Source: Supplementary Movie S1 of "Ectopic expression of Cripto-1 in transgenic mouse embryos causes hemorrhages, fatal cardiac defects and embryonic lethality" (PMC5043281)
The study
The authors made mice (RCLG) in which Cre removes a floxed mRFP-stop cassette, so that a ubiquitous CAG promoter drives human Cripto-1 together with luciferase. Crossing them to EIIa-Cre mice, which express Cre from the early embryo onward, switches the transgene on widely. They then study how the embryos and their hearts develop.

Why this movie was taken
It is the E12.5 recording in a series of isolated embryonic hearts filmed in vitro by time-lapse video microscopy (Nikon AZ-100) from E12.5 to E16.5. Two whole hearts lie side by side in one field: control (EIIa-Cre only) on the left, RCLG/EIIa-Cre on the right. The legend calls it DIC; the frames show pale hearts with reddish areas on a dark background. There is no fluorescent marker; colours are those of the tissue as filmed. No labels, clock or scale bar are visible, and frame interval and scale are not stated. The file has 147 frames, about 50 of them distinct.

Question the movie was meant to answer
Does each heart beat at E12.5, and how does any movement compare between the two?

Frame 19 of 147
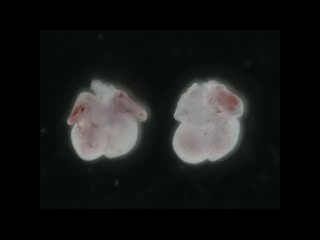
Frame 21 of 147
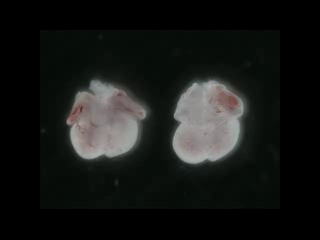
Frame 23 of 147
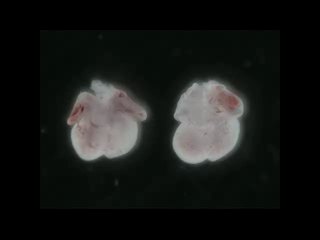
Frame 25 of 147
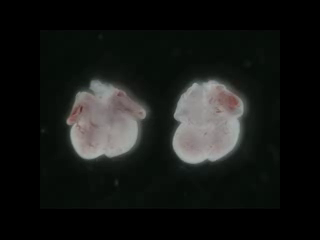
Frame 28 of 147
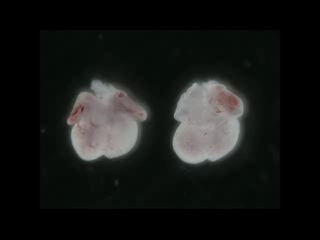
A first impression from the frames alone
A heart with well-sized chambers shows no coordinated beat through thirteen visible contractions of its neighbour. Frames: the transgenic heart keeps its walls and trapped atrial blood in place throughout, while the control repeatedly reshapes atria and ventricles. Only this window separates the two, because both are quiet afterwards. Established: loss of embryonic contractility can kill mouse embryos well before E12.5, so chambers of this size are hard to reconcile with a heart that never beat. Inference: it probably beat earlier and stopped recently, or it tolerates isolation poorly. Stillness alone does not say whether pacemaking, conduction, calcium handling or contraction failed.

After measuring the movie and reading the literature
Cripto-1 heart stays still beside a beating control
At E12.5 one Cripto-1 heart shows no detectable movement while the control beside it contracts 13 times, as the paper already says; all five early-activated mutant hearts filmed are still, but the one later-activated mutant heart that I could open moves rhythmically.

What cannot be tested comes first: nothing in these files shows whether this heart beat in the embryo, or would beat if warmed or paced. The claim is therefore about movement in a dish.

In Movie S1 one E12.5 Cripto-1 heart lies beside one control. The control's atrium contracts 13 times between frames 3 and 75, by up to 0.8 px, and its other atrium moves up to 1.4 px; the Cripto-1 heart never exceeds 0.13 px and shows no rhythm. The file skips unchanged blocks, so perfect stillness is partly the encoder's doing. Refresh frames nevertheless show no new posture, and artificial pulses of 0.2 px survive similar compression. Smaller twitches, or beats between the roughly 50 distinct frames, remain possible. The control does not simply fall quiet after frame 77; it creeps slowly one way.

The finding is in the source paper, which says that this mutant's heartbeat 'was not observed'. The later EIIa-Cre mutants in S2-S5 are still too, making five of five.

The reader's inference that the heart once pumped is reasonable. Mutant embryos look normal through E13.5, and a few were viable at E17.5. Embryos that never beat lack blood flow and, by established knowledge, die earlier. 'Stopped recently' is weaker: hearts at five stages are all still, which fits poor tolerance of isolation, or beating too weak to see, at least as well. Normal E12.5 hearts beat stably in warm culture, but the Methods give no conditions for filming these. True weakness is also plausible: walls are thin at E12.5 and SRF, GATA4 and NCX1 are reduced. The failing step is untested.

One measurement goes against a general rule that Cripto-1 silences the heart, and against the paper's text. In S6, an E13.5 heart labelled as a tamoxifen-induced mutant moves 27 times in 354 frames, about half as often as the control's ventricular region and independently of it. Reduced to S1's scale and frame-thinned, it still reaches 1.61 px, against 0.02-0.05 px in the EIIa-Cre mutants. So the method can see a mutant beat. But this is one heart with an unverified label; the motion is mainly rocking, residual mRFP suggests incomplete switching, and S7 was not opened. I claim only that this heart is not 'barely detectable'.

Verdict: observation confirmed, already published, cause open. Ultrasound in the embryo, then warm, paced, blinded recordings of several hearts per genotype, would decide.

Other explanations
These are causes of the stillness and overlap in part. R1, hearts beat in the embryo but tolerate isolation or cold worse: about 45%. For: embryos look normal to E13.5; the S1 control itself weakens and stops; normal isolated E12.5 hearts hold stable rates in 37 C culture and slow about 27% in hypoxia. Against: no recovery or pacing test; five of five still. R2, severe contractile weakness already present in the embryo: about 35%. For: thin wall and sparse trabeculae at E12.5 (Fig. S17), lower GATA4, SRF, NCX1 (Fig. 6), myofibril defect claimed at E14.5 (Fig. 4C). Against: survival to E14.5-E17.5; H&E does not show sarcomere function. R3, small or rare beats lost in compression or frame dropping: about 15%. For: skipped blocks; the paper says 'barely detectable' for S2-S5. Against: checks. R4, dead or longer-stored mutants: about 5%, no information. R5, frozen half-image: under 5%; refreshes update that half.

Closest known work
PMC5043281 (source; opened): the same observation on the same movie. What is left: numbers, a detection limit, and the S6 discrepancy. PMC5607254 (opened): Ncx1-null embryos never beat and lack blood flow; differs in that loss is from the start. PMC3229565 (opened): normal isolated E12.5 hearts beat stably in 37 C culture; no Cripto-1. PMC4744011 (abstract opening only): Fhod3 loss, myofibril defects, death at E11.5. PMC7203132 (abstract opening only): Rbm24 loss, sarcomere assembly, death about E12.5.

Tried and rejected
Stage drift or focus change (background unchanged between refreshes). Frozen half-image (refreshes update it). Codec hiding normal-sized beats. S6 mutant motion as tugging by the neighbour, or as an effect of S6's higher resolution and more distinct frames (rescaled and subsampled). Projected area as a measure: uninformative in both S1 hearts and in S6. A check returned nothing and is not used. Searches on Cripto-1 and embryonic heart contraction returned only the source paper for this phenotype.

